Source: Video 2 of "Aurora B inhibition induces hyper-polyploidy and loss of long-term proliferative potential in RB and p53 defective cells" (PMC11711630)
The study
The authors treat human tumour cell lines with inhibitors of Aurora B, a kinase that controls chromosome partitioning and exit from mitosis. Such inhibitors are known drivers of polyploidy (extra chromosome sets). They ask what becomes of the treated cells over the longer term when RB and p53 function is missing.

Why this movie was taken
It follows living C33A cells (human, RB and p53 defective) after the drug is removed; Movie 1 is the untreated control. Cells received 200 nM AZD2811, then drug-free medium. The movie legend says 3 days of drug, the matching figure legend 2 days. Imaging ran from day 6 to day 10 after the start of treatment, one image every 30 min according to the legend. Single greyscale panel, apparently phase contrast, with no fluorescent marker. White and yellow arrowheads were added by the authors to point out cells. The scale bar is labelled 50 pixels; its length in µm is not given.

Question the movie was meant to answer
After the inhibitor is removed, do treated cells enter mitosis and divide, and what happens to them and any daughters?

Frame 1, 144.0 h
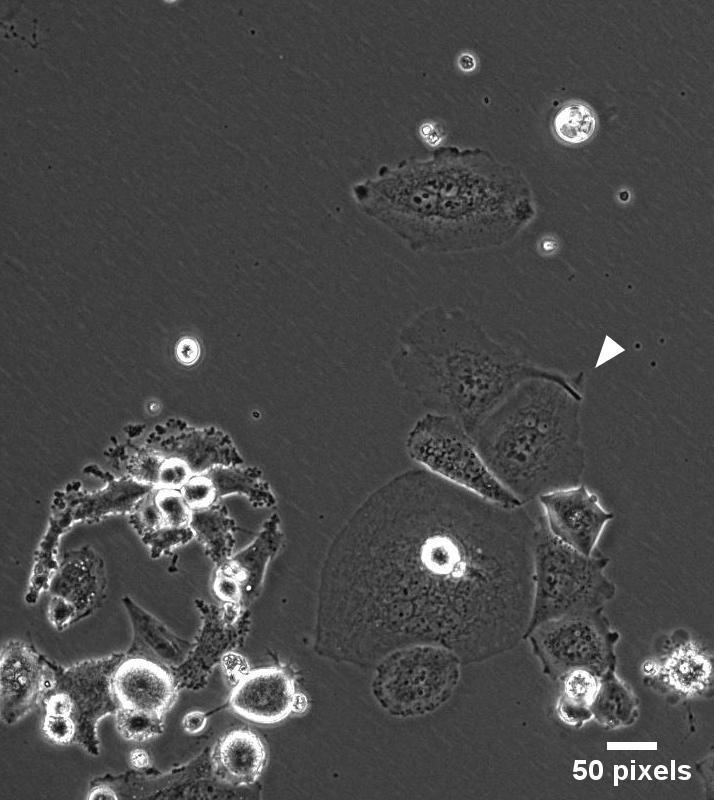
C33A cells normally round up, align their chromosomes on a bipolar spindle, split in two and flatten again. Aurora B, in the chromosomal passenger complex, corrects faulty spindle attachments, sustains the checkpoint and supports cytokinesis. In other work, cells with Aurora B blocked leave mitosis without dividing; lacking RB and p53, they can copy their DNA again and become polyploid. With the inhibitor gone, Aurora B activity should recover, so the movie asks whether these enlarged cells can enter mitosis, divide, and leave viable daughters.

At day 6 the population is strikingly uneven. One giant, thinly spread cell covers several times the area of the small polygonal cells beside it, as expected after growth and DNA replication without division, although phase contrast cannot measure ploidy. The flat cells near the arrowhead are also enlarged and in interphase, with dark, nucleolus-like bodies visible in the lower one. Smaller cells persist in the clusters; they may have escaped division failure or arisen from later divisions.

Several cells are round and phase-bright, some of them very large. These could be in mitosis, loosely attached or dying, and one frame cannot decide. Shrunken, granular bodies suggest that some cells have already died.

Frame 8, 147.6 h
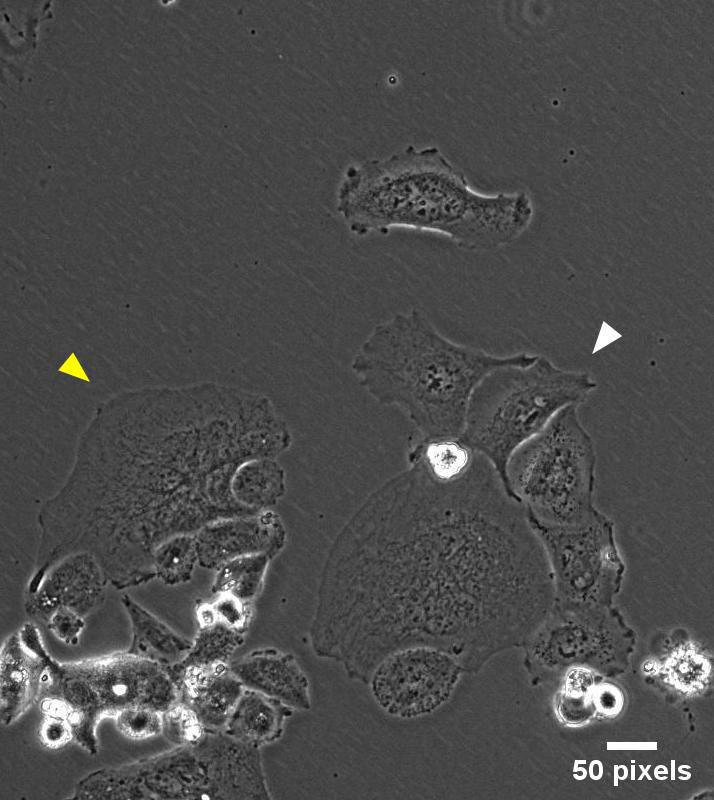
At least one of the large round cells was in mitosis and had regained a cleavage response. In the lower cluster, a giant cell still held by retraction fibres becomes a sphere at 145.0 h, is cut into several lobes by 146.0 h, and has flattened into at least two polygonal cells by 146.6 h, with bright debris beside them. More than two lobes suggests a multipolar spindle, probably from extra centrosomes left by earlier failed divisions. Aurora B has presumably recovered enough to support furrowing, though chromosome sharing would be uneven.

The cell group at the yellow arrowhead seems to end differently. Its bright lobes and ruffled margins spread and close the central gap, leaving one giant cell bordered by small ones. Some furrows probably regressed, although separate daughters spreading over one another could look similar.

Above the other giant, which remains flat, a granular cell contracts into a bright, irregular body, by rounding or early death. The round body on that giant drifts off, so it was only loosely attached.

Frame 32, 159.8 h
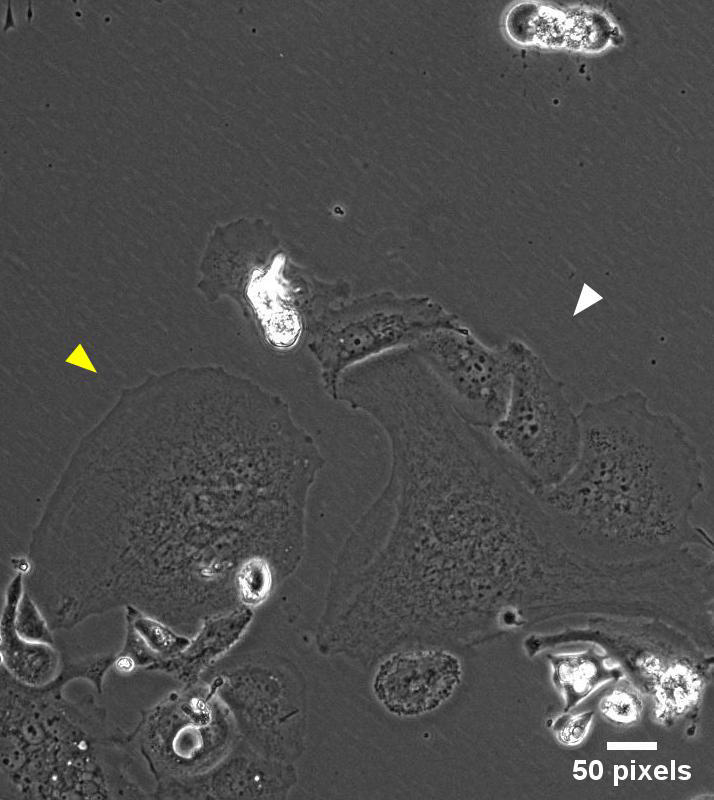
Smaller cells still complete the division cycle after drug removal. The two flat cells near the white arrowhead round up and divide between 147.6 and 149.6 h, each leaving a pair, the left one still blebbing. All four daughters are spread in a row by 151.7 h and remain separate through at least 157.8 h. This two-way cleavage suggests functional bipolar spindles and restored Aurora B activity, although chromosome sharing is unseen. By 159.8 h a bright body covers the leftmost daughter, either a dying cell or one that landed there.

Entering mitosis does not guarantee success. The solitary cell rounds by 151.7 h and is still a sphere held by retraction fibres at 155.2 h, over three hours later, which fits delayed mitosis. A free sphere lies there at 156.3 and 156.8 h, and by 157.3 h nothing attached remains, so the cell was lost without visible daughters. A trilobed group that settles at the top edge spreads as three adjoining cells from 150.6 to 152.2 h, as after a three-way cleavage, then collapses together at 152.7 h into granular bright bodies, probably dying. A lower-cluster cell also contracts sharply and disappears.

Both giants stay flat throughout, with no visible mitosis, which fits a long interphase or arrest.

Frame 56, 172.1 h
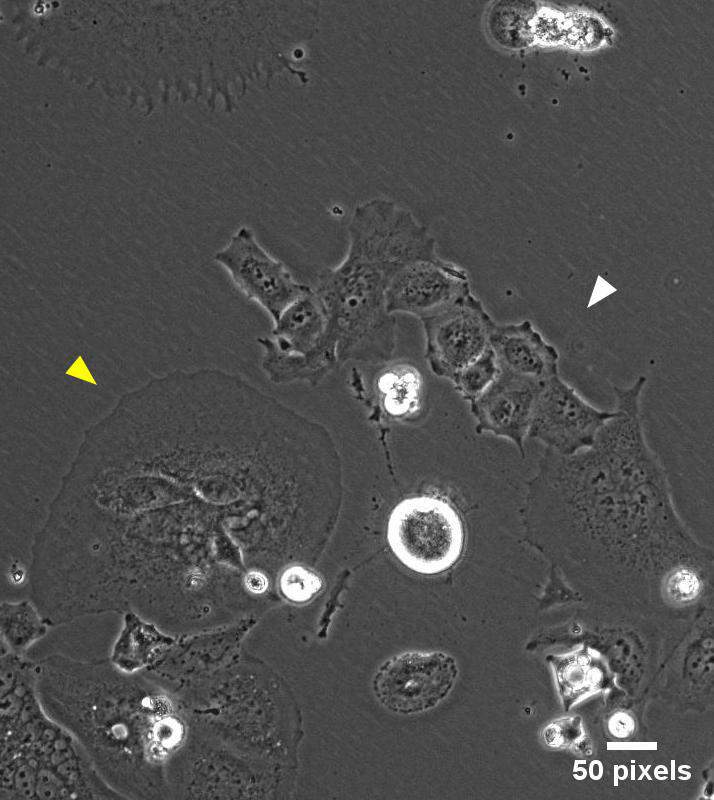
The dividing lineage near the white arrowhead completes a second cycle, and one of its divisions is three-way. The leftmost cell is rounded at 166.0 h and a flattened pair by 167.5 h. The rightmost contracts at 167.5 h, shows three lobes at 168.0 h and leaves three separate cells by 168.5 h, suggesting a tripolar spindle, probably from extra centrosomes. Its neighbour rounds at 169.5 h and is a pair by 170.6 h. A small round body also settles on the row at 166.0 h and flattens, so one cell apparently joins from outside. With the undivided fan-shaped cell, the row of four becomes about nine, some 17 to 21 h after the first divisions. Thus these daughters could replicate and divide again, though chromosome balance is unseen. The leftmost daughter was intact by 160.3 h, so the bright body had only been lying on it.

The central giant was not permanently arrested: after its central region changes texture from about 165 h, it retracts between 171.1 and 172.1 h into a smooth, enormous sphere, leaving dark strands behind. This most likely marks mitotic entry after a long interphase, although rounding before death remains possible. The yellow-arrowhead giant stays flat, with spindle-shaped outlines over its centre that may be small cells crawling across or beneath it.

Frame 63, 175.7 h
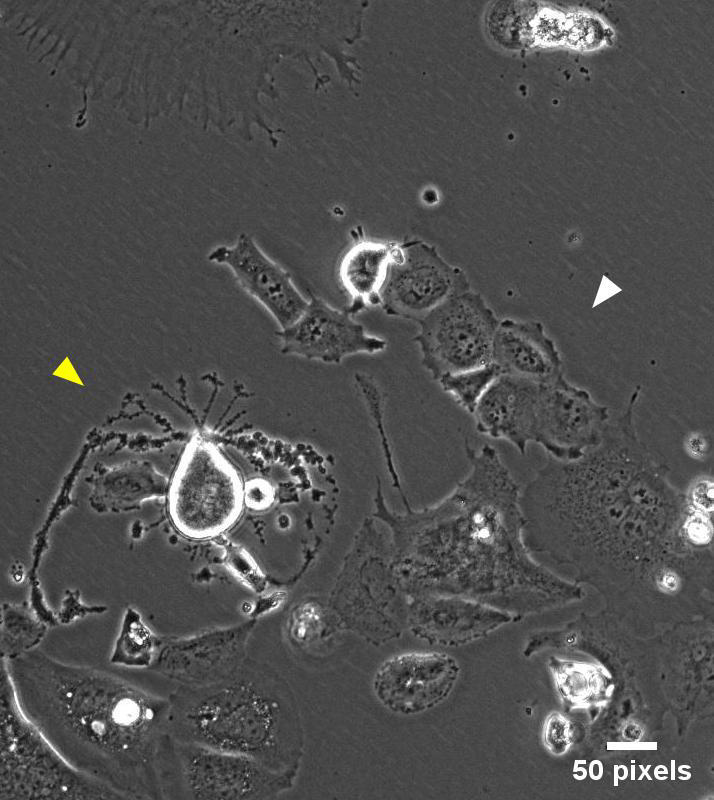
The central giant was in mitosis, and it leaves mitosis by furrowing into lobes. Its smooth sphere persists through 173.1 h, then blebs violently and throws out arms at 173.6 h, as the cortex contracts at mitotic exit. By 174.6 h it is already respreading, and at least three unequal cell outlines now occupy its site. That argues against my alternative of rounding before death and suggests multipolar cleavage, although chromosome shares, complete separation and lasting survival remain unproven.

The yellow-arrowhead giant follows. Its lower margin peels away from about 173.1 h, and between 174.6 and 175.7 h the cell contracts into a phase-bright teardrop, tethered by branching retraction fibres. This is probably mitotic entry, since the other giant looked similar before exiting mitosis, but death is not excluded. Its withdrawal uncovers small cells at its former site, supporting the idea that they lay over or under it.

In the row near the white arrowhead, the large fan-shaped cell also rounds by 175.7 h, probably entering mitosis.

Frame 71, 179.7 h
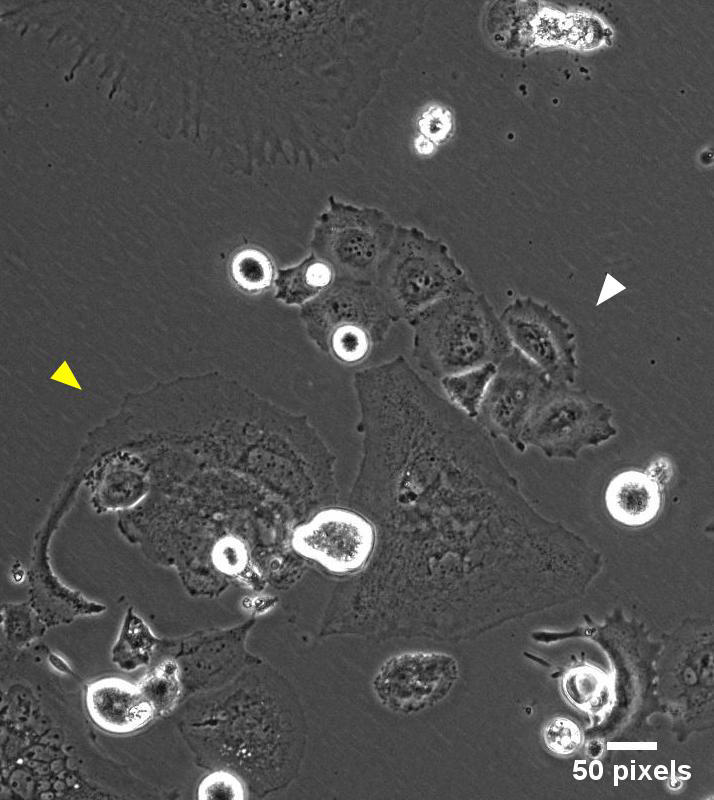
The yellow-arrowhead giant was leaving mitosis rather than dying. It blebs violently at 176.2 h, then respreads by 177.2 h across its old footprint, probably guided by retraction fibres. It returns as at least two parts: an outer arc-shaped sheet, which carries its own nucleolus-bearing nucleus by 178.7 h, and a broad inner sheet. Their border blurs by 179.7 h, so full separation is unproven, but at least one nucleated daughter seems to have been partitioned off.

The central giant fares worse: its separate outlines merge into one huge triangular cell by 179.2 h, so most furrows probably regressed. Aurora B recovery may permit furrowing without stable abscission; multipolar spindles or chromatin bridges could explain this, but neither is visible.

The fan-shaped cell shows four lobes at 176.2 h. The outer two flatten into daughters by 177.7 h, while the two small ones stay round between them until one spreads into a small cell by 178.7 h. This suggests an unequal multipolar cleavage with viable fragments, not simple debris. The neighbouring elongated pair rounds together by 179.2 h, fitting near-synchronous mitotic entry of sisters, though no cleavage is seen yet. The flat cell right of the central giant pulls in at 178.7 h and is a sphere by 179.2 h, by mitotic rounding or early death.

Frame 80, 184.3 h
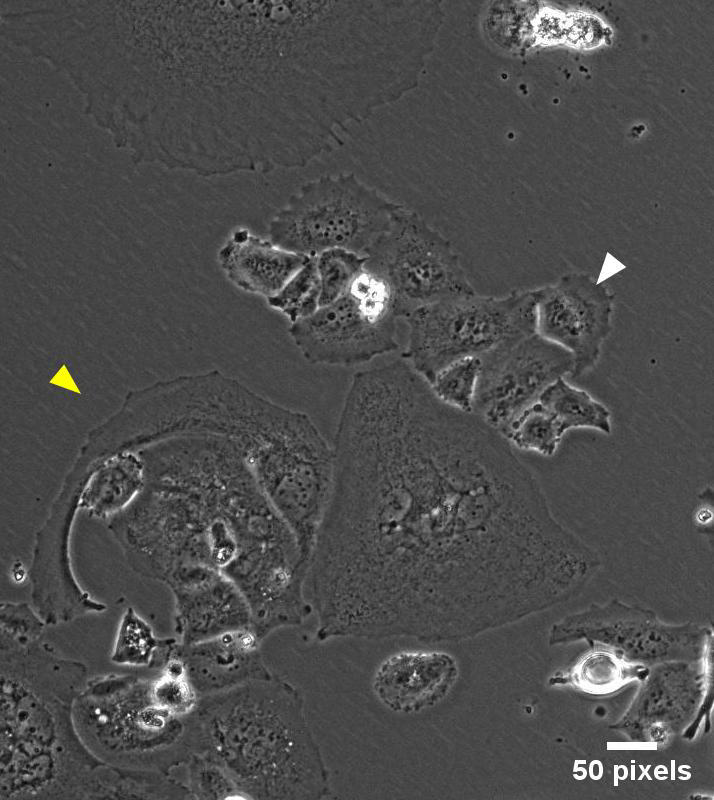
The central giant has returned to interphase as one cell, supporting failed cytokinesis. Its margin stays continuous, while several rounded, nucleus-like outlines become clearer around a granular centre. It is probably multinucleate, with nuclei rebuilt around separate chromosome groups.

The yellow-arrowhead giant's products look more clearly separate: from 182.8 h a sharp border re-emerges beside a large nucleus containing many nucleoli. Part of the sheet is therefore probably an overlapping daughter, although a fold could look similar.

The elongated sisters that rounded together in the row end differently. The left one blebs and is lobed at 180.3 to 180.8 h but respreads by 181.8 h as one cell, so its furrow probably regressed. The other stays spherical until 183.3 h, about four hours, then breaks into bright lobes, probably apoptosis after prolonged mitosis. The two small cells beside them come from the fan-shaped cell: its second small body spreads by 181.3 h. At the row's other end, one product of the earlier three-way cleavage rounds at 183.3 h and is two cells by 184.3 h, about 15 h after it formed, so an apparently tripolar mitosis can leave a daughter able to divide.

The sphere right of the central giant is gone by 180.3 h without attached daughters, which fits detachment or death.

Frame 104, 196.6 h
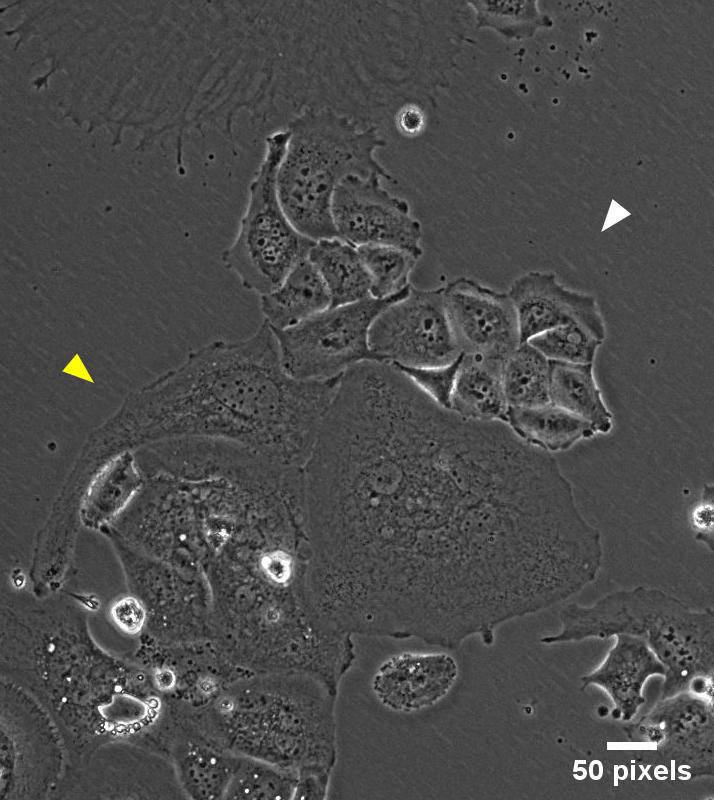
The white-arrowhead lineage continues its third round of division, so its surviving daughters can keep cycling. Three neighbouring cells divide in a wave: two yield elongated pairs by 186.4 h, one daughter still round, and the central cell rounds by 188.4 h and is a pair by 190.5 h. This subgroup grows from six cells to nine, roughly 16 to 21 h after the previous divisions, and tightens into a cobblestone patch. Two of these mothers apparently came from the three-way cleavage at 168 h, so all three of its products have now divided, whatever chromosomes they received. A flat cell in the upper subgroup also rounds at 188.4 h and probably leaves two; the lobed dead body there has gone.

The central giant stays one flat cell with several nucleus-like outlines and no new mitosis. In the yellow-arrowhead group, the arc-shaped sheet still carries its own nucleolus-rich region, which supports separation of at least one daughter.

Other rounded cells are harder to read. At lower right, a bright cell on retraction fibres, already contracted before this interval, stays so until 191.5 h and spreads into a star shape only at about 192.5 h, without dividing. So long a contraction need not be mitosis; stress or loose attachment is as likely.

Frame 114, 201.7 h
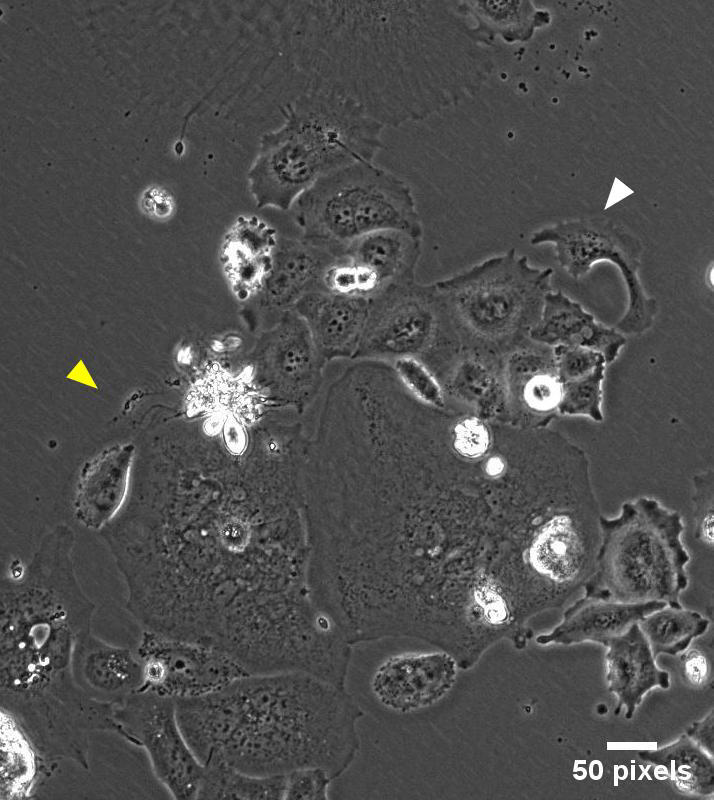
The proliferating lineage keeps dividing, while the yellow-arrowhead sheet abruptly contracts. The flat cell linking the upper subgroup to the row has cleaved by 197.6 h, and its daughters are spread apart by 199.1 h. In the row itself, one cell is a sphere at 199.7 h, two lobes at 200.2 h and a flattening pair by 200.7 h, when the cell beside it rounds in turn. A small upper-subgroup cell rounds at 200.7 h and is two-lobed by 201.7 h; such prompt two-way cleavage fits restored Aurora B function. Its elongated neighbour, the cell that earlier left mitosis undivided, is a sphere by 199.7 h but a granular, blebbing body by 201.7 h, either exiting mitosis or dying.

The arc-shaped sheet is still flat at 201.2 h and half an hour later is a bright, violently blebbing mass on retraction fibres. Because the adjoining giant stays spread, these were probably separate cells. With no sustained smooth sphere seen, apoptosis is plausible, though rapid mitotic exit is not excluded.

The central giant remains in interphase. The bright bodies appearing over it probably drifted in from detached or dying cells. The white-arrowhead cell stretches into a crescent, loosening the patch.

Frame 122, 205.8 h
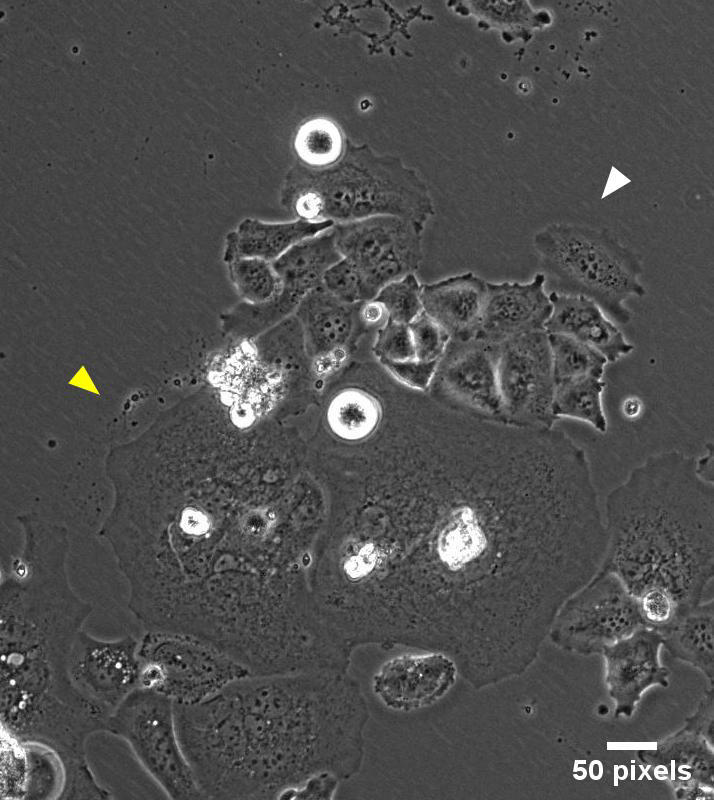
The lineage keeps entering mitosis, but one division now produces three cells. In the row, a broad flat cell is a sphere by 203.2 h and a flattening pair by 204.3 h. Its neighbour, flat with one nuclear region at 204.3 h, is a sphere at 204.8 h, three lobes at 205.3 h and three small cells by 205.8 h, beside an older triangular cell. This suggests tripolar cleavage, probably from extra centrosomes, so restored furrowing need not mean accurate chromosome sharing. The row cell that had rounded at 200.7 h is gone by 202.2 h with no attached daughters, so rounding again does not ensure division.

The granular, blebbing cell in the upper subgroup was leaving mitosis: it respreads from about 202.7 h, apparently into two cells. By contrast, the yellow-arrowhead mass stays lobed for four hours without respreading, strengthening the case for apoptosis.

The uppermost cell pulls in from 203.7 h and is a smooth sphere by 205.3 h, probably entering mitosis. The sphere over the giants' border appears without loss of a flat cell there, so it probably drifted in. The thin giant above withdraws, leaving dark strands; its fate is unseen. The central giant remains in interphase.

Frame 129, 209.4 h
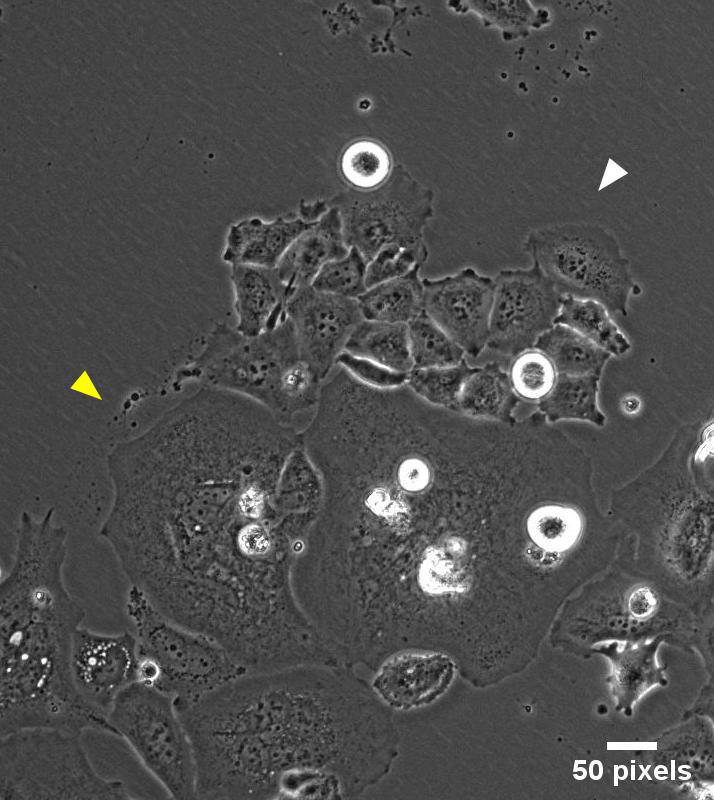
The dividing lineage remains in cycle, while loosely held cells are lost around it. In the row, one of two adjoining broad cells is still flat at 207.3 h, is cleaving in two by 208.3 h and leaves two flattening daughters by 208.9 h. Its neighbour becomes a smooth sphere by 209.4 h, probably in mitosis. This prompt two-way cleavage again fits restored Aurora B function. The three cells from the probable tripolar division seem to remain attached and spread, though any chromosome imbalance may act later.

The uppermost sphere vanishes by 206.3 h with no attached daughters, so my reading of mitotic entry is unproven; it probably detached. The broad cell beneath survives, then contracts from 208.3 h into a new sphere by 209.4 h.

The lobed yellow-arrowhead mass leaves its site by 206.3 h without respreading, supporting death. The sphere once over the giants' border crosses the central giant, confirming it was loose. Both giants stay spread, with no mitosis.

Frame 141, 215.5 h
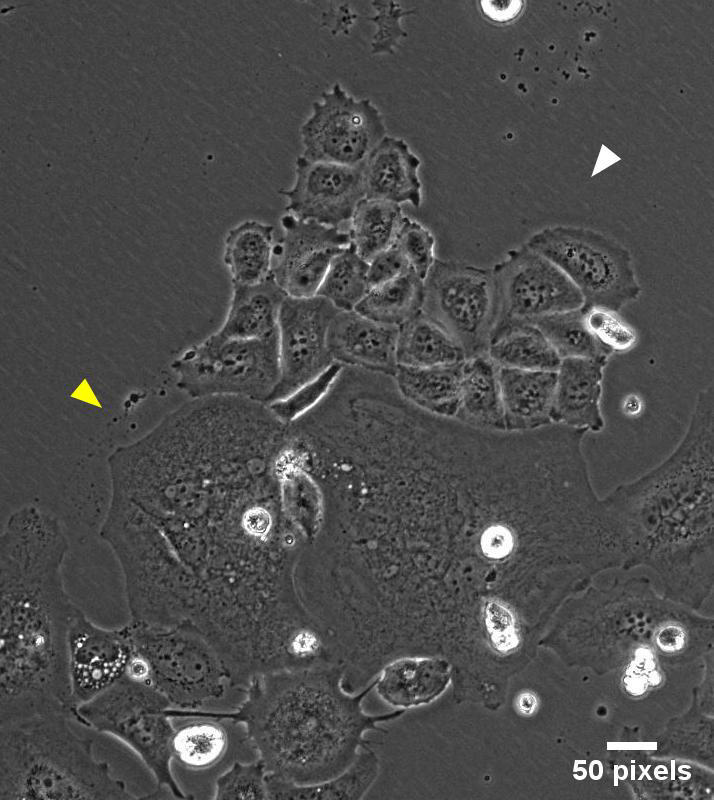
The dividing lineage keeps cycling, but multipolar cleavage recurs. The uppermost sphere, formed from the broad cell there, is three lobes at 209.9 h and three adjoining small cells by 210.4 h, which remain spread at 215.5 h, again suggesting a tripolar spindle. A different flat cell directly beneath rounds by 213.4 h, shows three bright lobes at 214.5 h and flattens among small cells by 215.5 h; an older cell there makes its daughter count uncertain. By contrast, the row's sphere contains a dark band resembling a metaphase plate at 209.4 h and leaves daughters on either side by 210.4 h, supporting bipolar division.

Other cells fare less clearly. A small cell at the row's outer end contracts into an irregular bright body that persists for at least two hours, probably dying. The star-shaped cell rounds by 211.4 h and is a lobed mass by 215.5 h, either blebbing at exit or dying.

The giant below abruptly retracts after 214.5 h, leaving long arms, probably entering mitosis. The central giant remains in interphase.

